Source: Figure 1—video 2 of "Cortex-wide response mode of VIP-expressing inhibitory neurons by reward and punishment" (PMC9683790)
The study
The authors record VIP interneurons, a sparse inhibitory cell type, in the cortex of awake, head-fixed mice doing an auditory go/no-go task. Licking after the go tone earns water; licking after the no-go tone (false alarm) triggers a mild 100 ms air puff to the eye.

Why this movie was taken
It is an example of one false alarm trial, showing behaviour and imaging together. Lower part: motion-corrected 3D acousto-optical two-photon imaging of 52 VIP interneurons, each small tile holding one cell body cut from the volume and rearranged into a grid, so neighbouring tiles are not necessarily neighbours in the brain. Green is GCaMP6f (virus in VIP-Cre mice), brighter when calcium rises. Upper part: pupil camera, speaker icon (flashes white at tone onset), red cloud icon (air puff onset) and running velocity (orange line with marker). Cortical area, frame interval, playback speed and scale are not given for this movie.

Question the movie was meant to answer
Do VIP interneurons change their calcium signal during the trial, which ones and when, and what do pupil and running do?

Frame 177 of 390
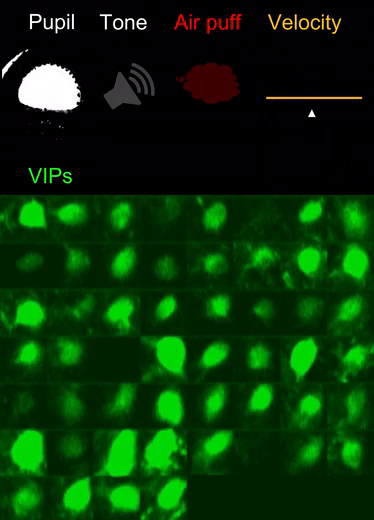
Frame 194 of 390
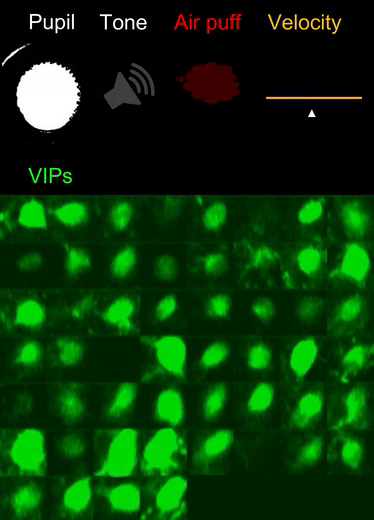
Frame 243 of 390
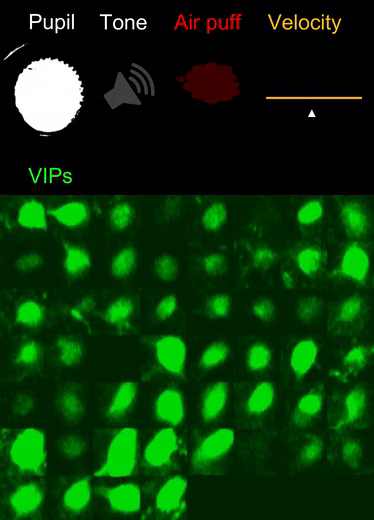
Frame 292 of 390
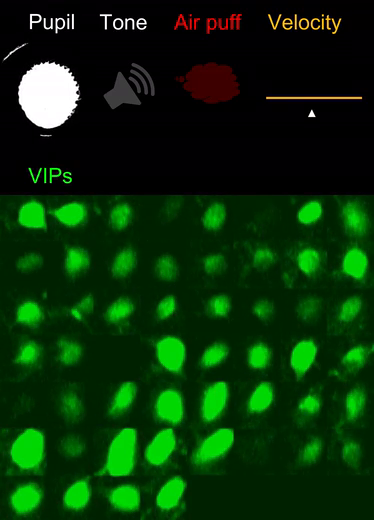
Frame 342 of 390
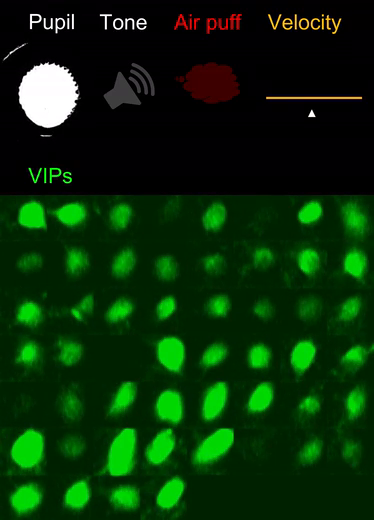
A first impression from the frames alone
A subset of VIP interneurons stays bright to the end of the movie instead of decaying. Seen: these somata are faint or intermediate before the tone. They brighten after the puff and are still clearly above their pre-tone appearance at 390, long after the startle and after the pupil has largely steadied. Other tiles peak and fall in the same period. Known: GCaMP6f clears within a fraction of a second to about a second after spiking stops. A trailing average of about 20 frames cannot hold a signal for some 200 frames. Inference: these cells may keep firing at a raised rate after the error, a persistent state that could keep the local circuit disinhibited, while other VIP cells give a transient. The frame interval is unknown and some of these cells are near saturation, so the plateau may hide a slow decline.

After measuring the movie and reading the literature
Some VIP neurons stay raised after the puff
In one punished error trial, 41 of 51 measured VIP interneurons end brighter than at any time before the tone, but the spread is graded, screen saturation and a pre-tone upward drift exaggerate it, and the source paper already plots such sustained responses.

What cannot be tested comes first. There is one trial, no comparison trial, no calcium-insensitive channel and no raw signal, so whether these neurons keep firing, and why, is open.

What is seen is a raised signal at the end. In this false alarm trial 41 of 51 VIP interneurons end brighter than in any window before the tone. Many cells were already climbing before the tone, however, and only 22 of 51 (unsaturated pixels) or 15 of 51 (whole somata) also end above that extrapolated climb; five end dimmer. Of the five named cells, four retain 77-99% of their rise in somata; row 7 tile 3 decays, retaining 30%, and 7% in unsaturated pixels. Row 6 tile 5 fails the ramp test in whole-soma values and may have drifted. Three named cells pass every test: row 1 tile 2, row 5 tile 5 and row 7 tile 1.

The plateaus look flatter than they are. At the end 38-71% of the soma pixels in the four holding cells sit at the display ceiling. In unsaturated pixels they retain 37-74%, and 27 of all 51 cells are still falling. Nor do persistent cells form a clear subset: 21 of 46 responders keep more than half their rise in somata, in one broad spread. Unsaturated pixels give 7 of 46 and only a marginal hint of two groups.

The pupil also remains enlarged, 59 pixels against 51 before the tone, so the animal was not back at rest. After the puff the population follows the pupil (r = 0.82), but before the tone the relation is inverted (r = -0.84), short-term changes do not correlate significantly, and five cells peak clearly later than the pupil. Arousal is a plausible driver, not a demonstrated one. If the tone icon follows the real tone, the tail lasts some 6-8 s, making further calcium entry likely; a persistent error state and disinhibition are not shown.

The source paper already shows this kind of response. It names sustained, delayed and slow VIP groups from reward, plots false alarm activity still raised at 4-5 s in many cells, links larger late responses to larger dilation, and shows false alarm responses without arousal increase. In a second study VIP cells continue to fire after the stimulus and are modulated by errors. What remains is a slightly longer view of one clipped trial. Video 1 cannot test it. The finding is partly confirmed, already in print, and of low interest.

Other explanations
1. Slow baseline or focus drift as main cause of the late offset: 20%. For: 33 of 51 cells climb before the tone, and removing an extrapolated ramp cuts 41 cells to 22 or 15; r6t5 has a 4.7 px centroid shift and pre/end shape correlation 0.80, though saturation can also spread its outline. Against: r1t2, r5t5 and r7t1 pass the ramp test in both measures, with shifts of 1.2-1.8 px.
2. Slow calcium extrusion or buffering after a strong burst, without further spikes: 10%. Against: r5t5 rises again late; r3t2, r6t5 and r7t1 also meet a late-rise criterion (4 of 51), but r7t1 simply peaks late and r6t5 may drift; r7t3 saturates as strongly yet decays. Cannot be tested without electrophysiology.
3. Display saturation alone: 5%. For: 38-71% of soma pixels in the four cells are at the ceiling at the end. Against: 0-12% were before the tone, and never-saturated pixels remain raised.
4. A distinct persistent error-signalling subset: 5%. For: real heterogeneity, and a marginal two-component preference in unsaturated pixels (BIC 2.7 vs 4.2). Against: one component preferred in soma values; no comparison trials.
5. Moving-average smear: rejected; fade-in ends in about 20 frames, against some 200.
6. Neuropil contamination: small; surround peaks near 200 and falls back in most tiles while somata stay up. The unsaturated measure includes some surround, so it may overstate decay.

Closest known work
Nearest: PMC9683790 (source paper, opened): same task, cell type and FA outcome; names sustained, delayed and slow VIP classes (from reward) and plots FA activity still raised at 4-5 s. Left as new: only a tail a few seconds longer, in one clipped trial with uncertain timing.
PMC10697397 (opened at passages): V1 VIP cells in a visual go/no-go task 'continue to fire during the poststimulus period' in wild-type mice, modulated by errors (false alarm and miss). Same: prolonged post-error VIP calcium activity. Differs: visual task with distractors, time-out instead of air puff, disease-model focus.
PMC5105162 (not opened; abstract opening): longer pupil dilations accompany sustained cholinergic activity; a lead for the drive, not a test.

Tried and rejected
Whole-soma means alone (clipped; never-saturated pixels added). Averaging smear (fade-in ~20 frames). Repeated or frozen frames: 2 near-zero differences in the file. Grid position as a sign of depth or drift: Spearman -0.08, p = 0.60. Pre-tone ramp as predictor of retention: rho 0.26, p = 0.08; ramp extrapolation, however, removes about half or more of the 41 cells. My earlier reading that the pupil explains the population shape is weakened: sign reversed before the tone (-0.84), 20-frame changes r = 0.35, p = 0.39. Two-component mixture: rejected for soma values, marginally preferred for unsaturated pixels. Decay constants not fitted because gamma, clipping and frame interval are unknown. Video 1 cannot act as a control. Six literature searches gave no closer punishment result. Positive control: the same measure finds decaying cells, unsaturated retention 0.04 in r6t8, 0.14 in r3t6, 0.07 in r2t8.

